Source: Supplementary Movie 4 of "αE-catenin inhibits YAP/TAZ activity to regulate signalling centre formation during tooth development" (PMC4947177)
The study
The authors delete Ctnna1, which encodes αE-catenin, in the dental epithelium of mouse embryos and test what this does to the incisor tooth germ and the mesenchyme around it.

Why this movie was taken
It belongs to an in vitro condensation assay. Freshly isolated E12 dental epithelium from Ctnna1 conditional knockout embryos (K14-Cre), without GFP, was laid on a near-confluent monolayer of control mesenchymal cells from the E11 first pharyngeal arch. The mesenchymal cells express histone 2B-GFP (green, nuclei). This is the Imaris automated-tracking version of Supplementary Movie 3; Movies 1 and 2 are the control-epithelium counterparts. Red dots and white arrows are tracking overlays, probably cell positions and displacements, but the paper does not define them. The epithelium is not labelled in the frames. Single panel, confocal, scale bar 100 µm. The methods state one image every 4 min for 24 h, started after overnight attachment; the printed clock (0 to 2 min 36 s over 157 frames) seems to count frames, so true timing is unsure.

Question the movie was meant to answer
How do individual mesenchymal cells move relative to the mutant epithelium?

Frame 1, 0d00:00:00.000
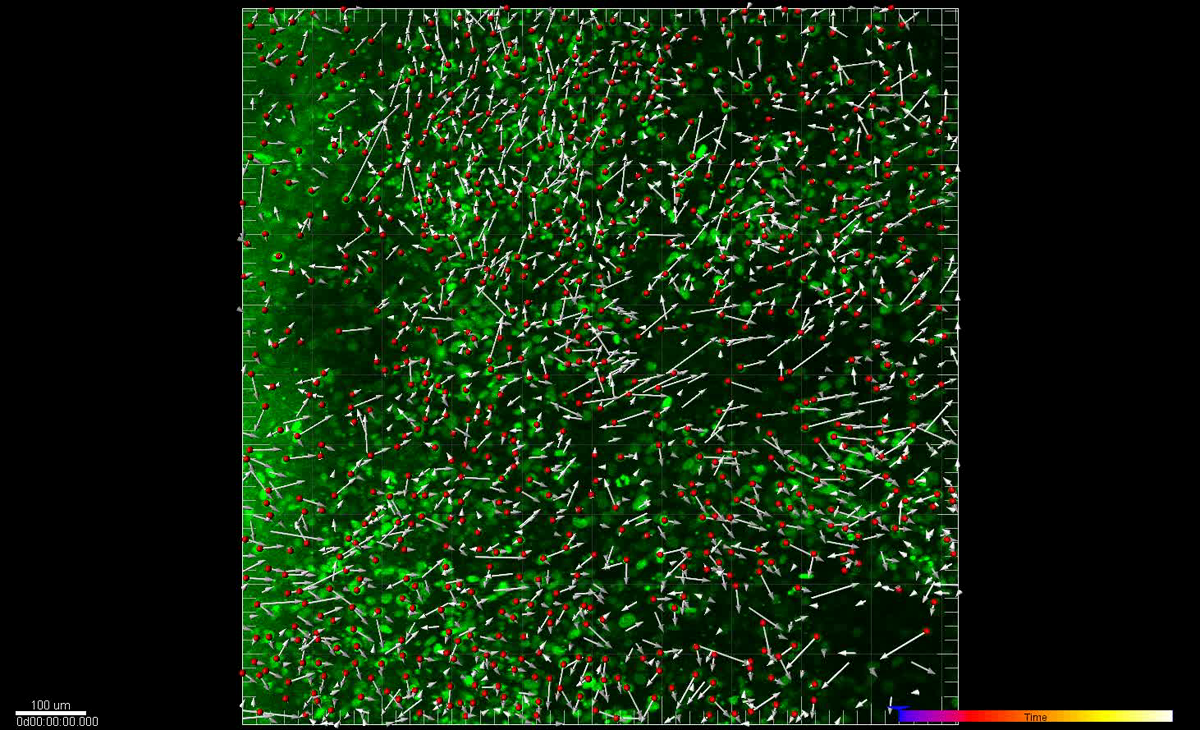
In early tooth development the dental epithelium signals to neural-crest-derived mesenchyme, which packs tightly beneath it. In earlier work on molar germs, epithelial FGF8 attracted mesenchymal cells while Sema3f repelled them, and the resulting compaction helped switch on odontogenic genes. This assay rebuilds that exchange in a dish, with first-arch mesenchymal cells carrying H2B-GFP in their chromatin, so each nucleus reports a cell's position, beneath an unlabelled epithelium lacking αE-catenin. That protein couples cadherin–β-catenin complexes to actin and, in other epithelia, restrains YAP, so its loss could alter the epithelium's architecture and the cues it sends. The mesenchyme is genetically normal, so a changed response would point to the epithelium, when compared with the control movies.

The mesenchyme now forms a populated but uneven layer, with crowded patches of nuclei beside sparse ones and no single compact aggregate. Sparse patches could be thin monolayer or lie near the explant, whose outline cannot be seen. Because filming began after overnight attachment, some patchiness may already be a response. If the arrows are track displacements, neighbouring cells share headings locally, but the layer shows no obvious common point of convergence. One frame cannot show whether cells are moving yet.

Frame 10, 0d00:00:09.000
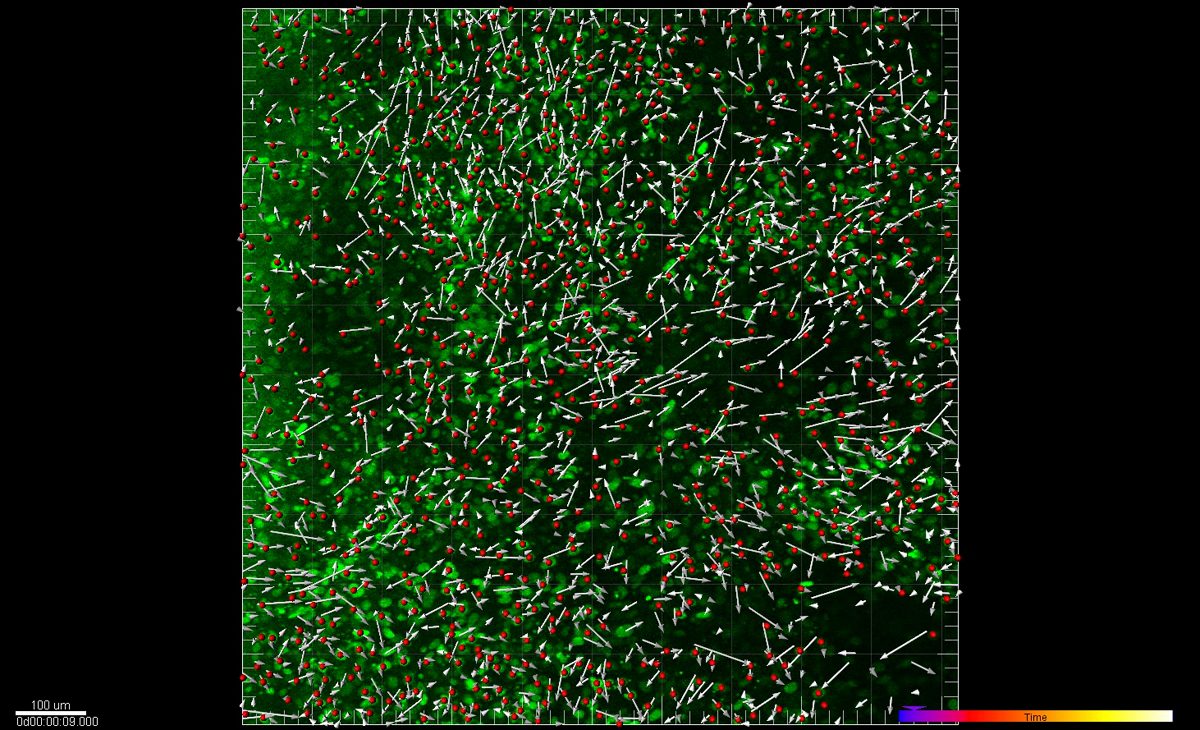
The mesenchymal cells shift only slightly and do not gather: tracked nuclei move by about 8 µm, less than a nuclear diameter, and the crowded and sparse patches keep their layout. Roughly half of that shift is common to the whole layer and much of it comes in a single step at the start, so it is settling of the dish or stage rather than migration. What remains, about 4 µm per cell, would fit slow crawling if the 4 min interval applies (36 min), in which actin-driven protrusions and adhesion turnover pull each nucleus along inside a layer crowded by neighbours.

The arrows stay nearly fixed while the dots move, so they probably summarise each cell's displacement over its whole track, and the local alignment noted earlier describes net travel, not movement at this moment. H2B-GFP and the haze along one side dim together without loss of nuclei. The control culture dims over the same frames, so the cause is optical. Directed attraction or repulsion by the mutant epithelium is not yet evident.

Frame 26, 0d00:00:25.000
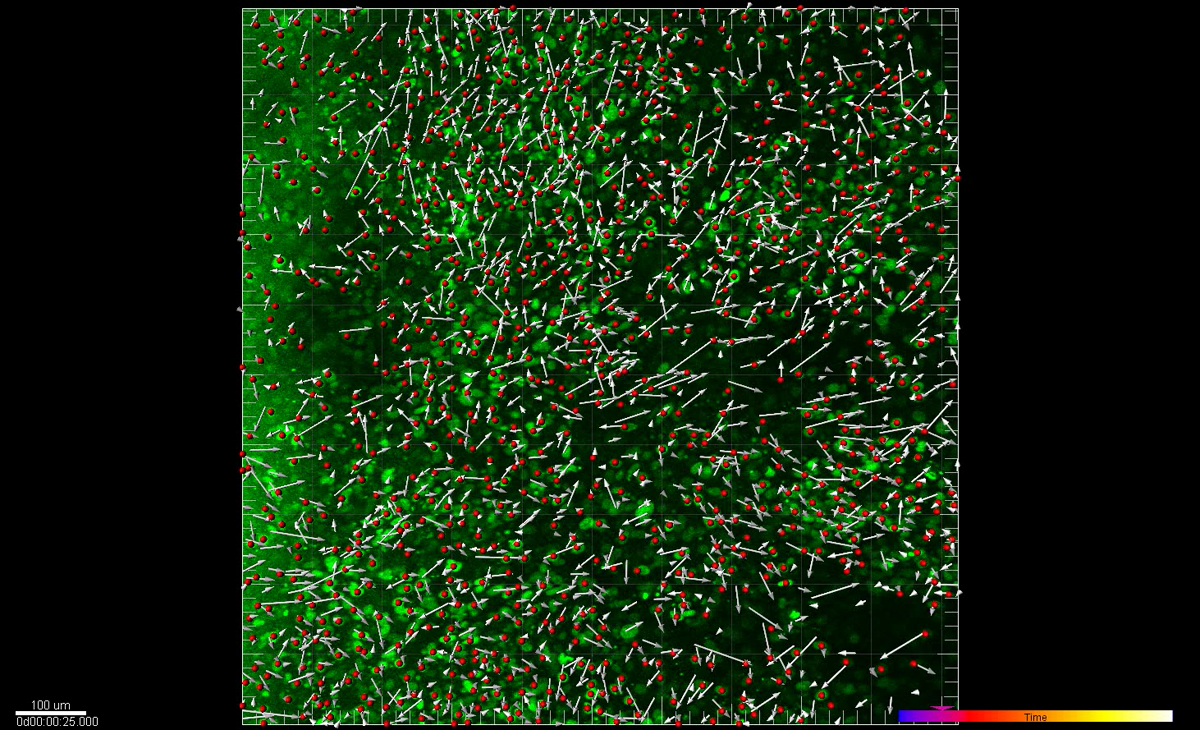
The mesenchymal cells begin to spread apart rather than condense. Single steps are short and mixed, but averaged over many cells they carry a pattern: cells of the large crowded patch edge away from the middle of the layer while cells on its opposite side edge the other way, so the two groups separate by about 8 µm. Uniform drift cannot produce opposite movements. If the 4 min interval applies, this covers about 64 min, and such modest net movement would fit cells that extend and retract protrusions but are held back by adhesion and crowding.

Sustained chemoattraction would be expected to raise density near its source, and strong repulsion to widen a cleared zone. Neither is evident. The slow separation could be weak repulsion, or simply cells in a crowded layer relaxing toward space, and the epithelium's edge remains unknown.

The haze along the margin has brightened again, and the control culture brightens with it, so this is a change in imaging and not new cells arriving.

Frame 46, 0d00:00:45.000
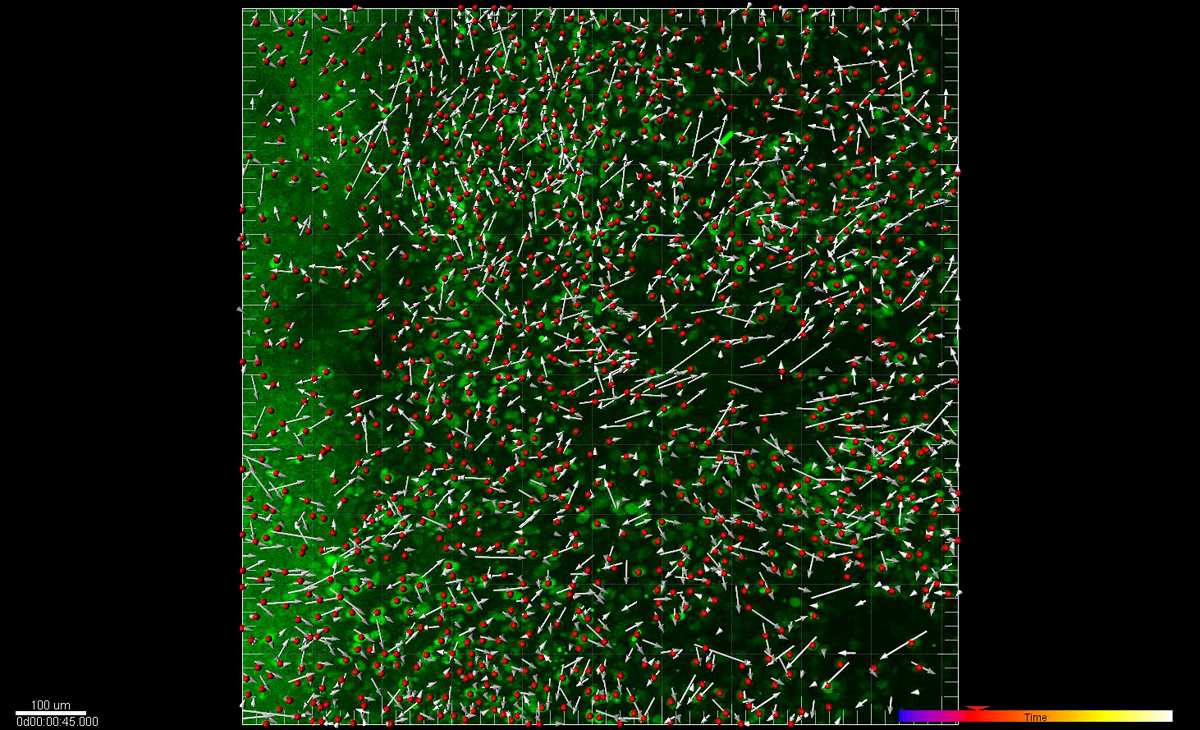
The mesenchymal layer keeps spreading without condensing. Nuclei take short individual steps, yet the crowded patch and the cells on the opposite side of the layer move apart by about 10 µm more, and cells in the central sparse area stream together in one direction across it by about 7 µm. If the 4 min interval applies, this adds about 80 min, long enough for crawling cells to begin accumulating if they shared a strong attractant, but no patch becomes steadily denser. The longer, roughly parallel arrows in and beside the central sparse area fit this streaming, as expected when neighbours guide one another through contact or open space, which needs no epithelial attractant. Too little FGF8-like attraction, or attraction and repulsion in balance, could both leave the layer free to spread; these frames cannot separate them or locate the explant.

Nuclear H2B-GFP dims across the layer while tracked positions persist. It dims in the control culture over the same frames, so the fading is optical and not evidence of cell loss.

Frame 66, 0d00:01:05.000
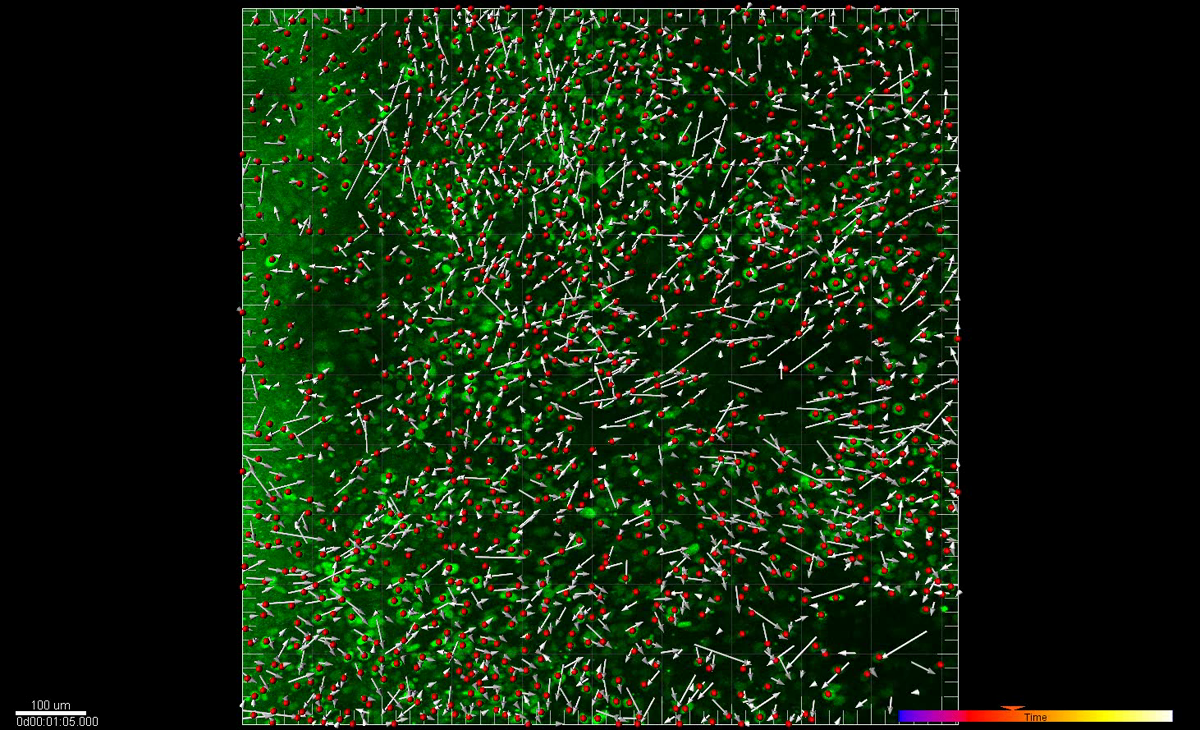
The mesenchymal cells continue to shuffle locally, with no condensation forming. Over about 80 more minutes, if the 4 min interval holds, most tracked nuclei move about 6 µm among the same neighbours. Beneath that shuffling the slow spreading goes on: opposite sides of the layer separate by another 7 µm, and cells in the central sparse area still stream across it the same way. The area is neither clearly filled nor widened, because cells enter along one side as others leave along the other. Immobility is therefore not the reason for non-aggregation. Cells beside control epithelium in the matching culture move only modestly further, about 8 µm over the same frames.

H2B-GFP nuclei sharpen again near the hazy margin and in patches elsewhere, without a rise in cell density, so the brighter cluster is not evidence of recruitment. The control culture brightens at the same time, which points to the imaging. The haze recedes and cannot be assigned to the explant.

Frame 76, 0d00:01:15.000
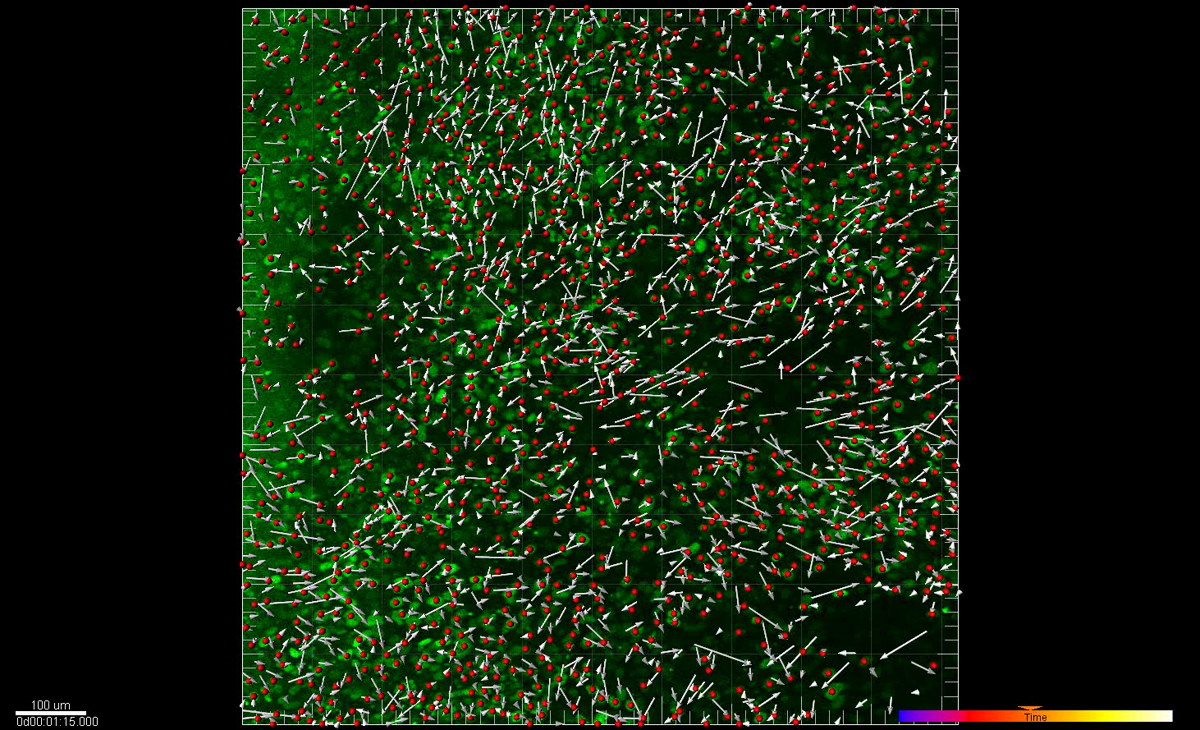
The mesenchymal cells keep crawling locally, and the layer still does not condense. Over about 40 more minutes, if the 4 min interval holds, tracked nuclei shift by about 4 µm among the same neighbours. The central sparse strip and the open corner stay thinly populated, so local motility is not adding up to detectable recruitment or clearance. In a field about 1 mm wide, this argues against a strong attractive centre within view, although the mutant epithelium could lie partly or wholly outside it.

My earlier picture of confined crawling needs a limit: if the arrows show whole-track displacement, most cells travel 20–40 µm, but a few per cent exceed 60 µm and the longest reach about 130 µm. The long travellers are over-represented in and around the central sparse area, where they run nearly parallel. Open space probably permits that longer travel without an epithelial cue, although local density elsewhere predicts distance only weakly.

H2B-GFP dims again in the lower cluster and the haze, and in the control culture too, while tracked nuclei remain, so cell loss is unlikely.

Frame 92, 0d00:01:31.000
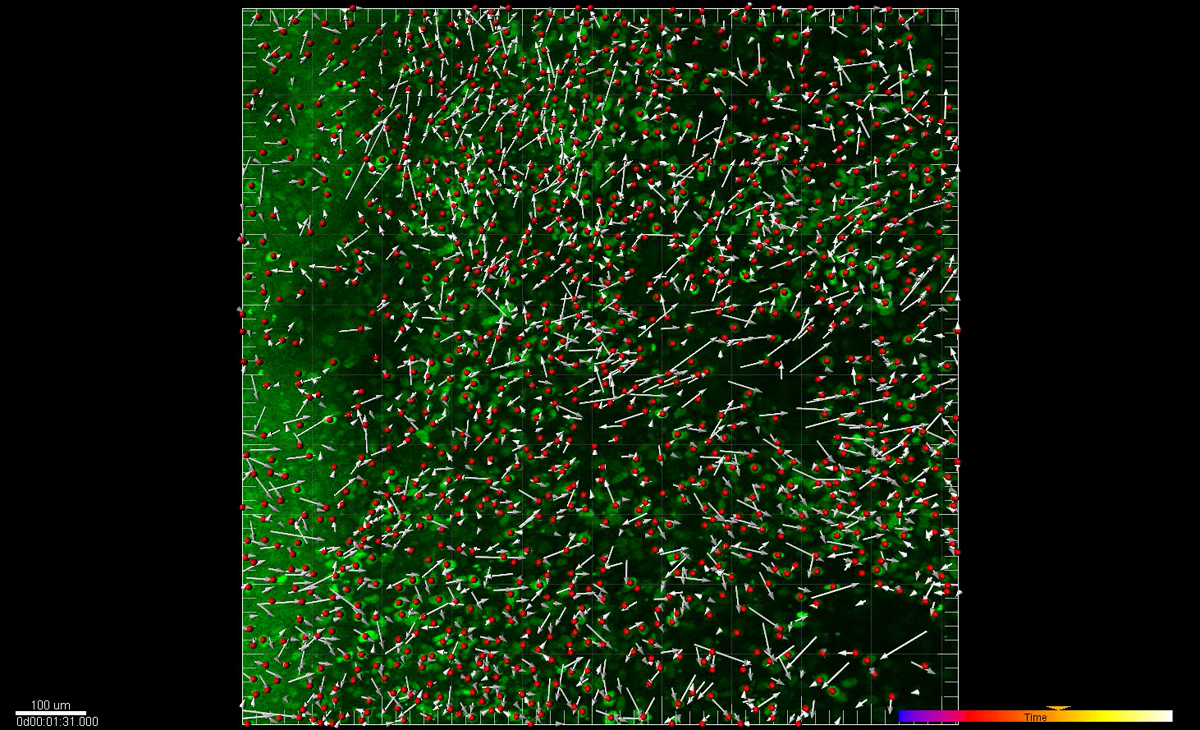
The mesenchymal cells still wander without condensing. Over about 64 more minutes, if the 4 min interval holds, nuclei make small shifts of about 6 µm, and the sparse areas at the centre, in the open corner and beside the hazy margin neither fill nor clearly widen. That interval would put filming near 6 h and the crawling speed near 6 µm per hour, which is slow. Cells beside control epithelium move at almost the same pace, about 7 µm per hour, so low speed alone does not explain the absence of clustering; poor persistence, crowding or a weak shared cue could.

Cells in the central sparse area again stream one way across it, by about 8 µm. If the arrows show whole-track displacement, cells on two opposite sides of this area travel away from it, but along the other axis they enter on one side and leave on the other. That is a fan-shaped stream passing through the gap rather than flight from it, so repulsion by the mutant epithelium remains unproven.

The marginal haze brightens abruptly at the end, too fast for cell recruitment, so a change in imaging is likelier.

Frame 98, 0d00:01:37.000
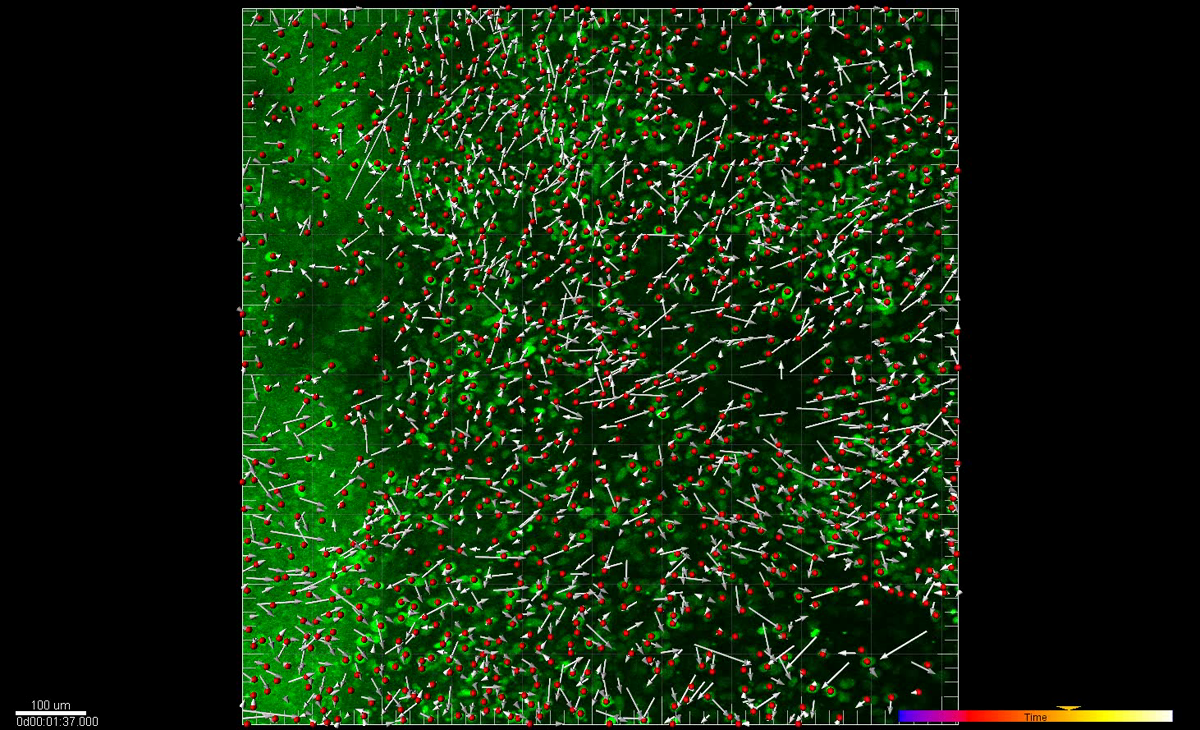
The mesenchymal cells barely change their arrangement. Over about 24 more minutes, if the 4 min interval holds, nuclei shift by about 3 µm in mixed directions, the same sparse areas stay open, and no patch gains density. That is too short for slow crawling to reshape the layer, so this interval neither strengthens nor weakens the evidence for slow spreading.

The clearest change is in the marginal haze, which brightens and broadens inward by about 50 µm along its lower half, while tracked cells there do not stream or crowd together. This is not a biological advance. In the culture with control epithelium a similar haze, arranged there in parallel bands, moves the same way over the same frames, and nuclei brighten in both. Two separate explants would not spread in step, so a shared focus or illumination change is the likely cause, perhaps a reflection whose position depends on focal height. The haze therefore marks neither the epithelium nor a pile of mesenchyme, and it does not demonstrate condensation.

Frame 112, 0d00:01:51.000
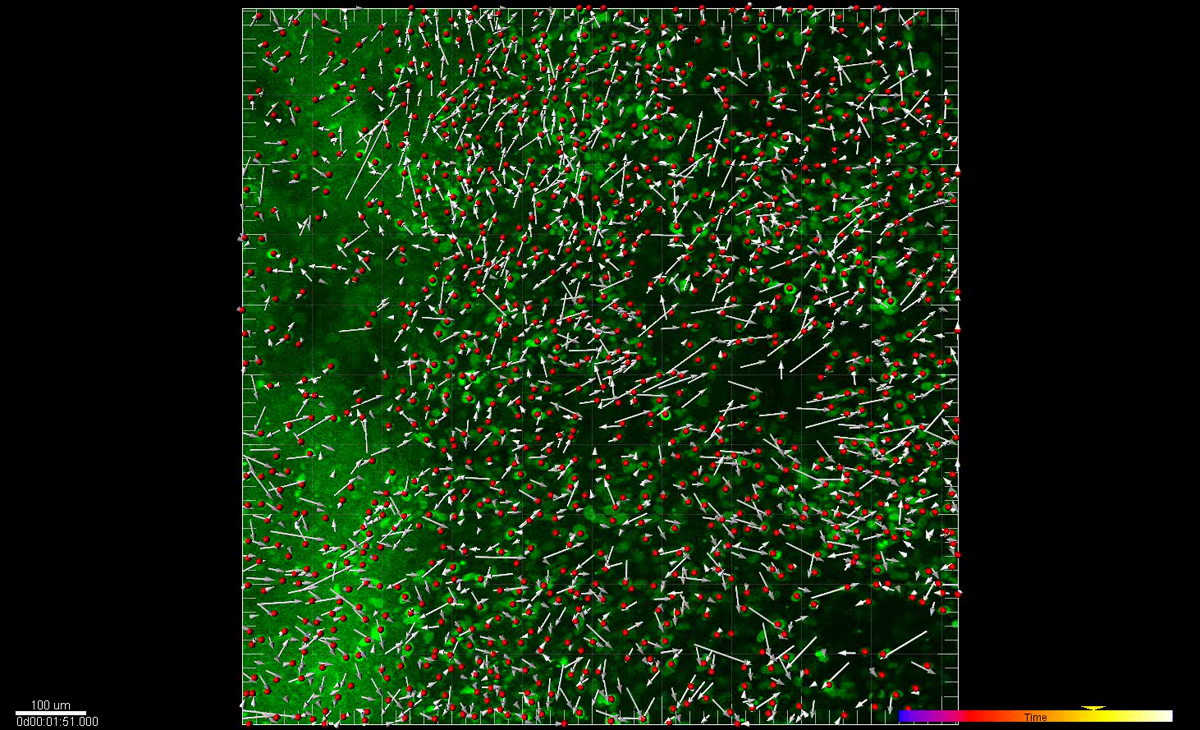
The mesenchymal cells keep jostling without condensing, and nothing suggests recruitment toward the hazy margin. Over about 56 more minutes, if the 4 min interval holds, tracked nuclei shift by about 5 µm after shared movement is removed, and the central sparse area and open corner stay thinly populated. Opposite sides of the layer still separate, but by only about 4 µm, and the stream across the sparse area has weakened. The spreading is probably losing its drive, as it would if cells were relaxing from crowding and not answering a steady repellent.

The haze pushes inward by roughly 40 µm along its lower half, while most nuclei beneath it hold their positions. The haze in the control culture advances by about 30 µm in the same frames, so this again reflects imaging and not mutant epithelium or mesenchyme sliding over the layer.

Nuclei near the haze sharpen briefly and then lose contrast, so their H2B-GFP brightness again says little about cell number.

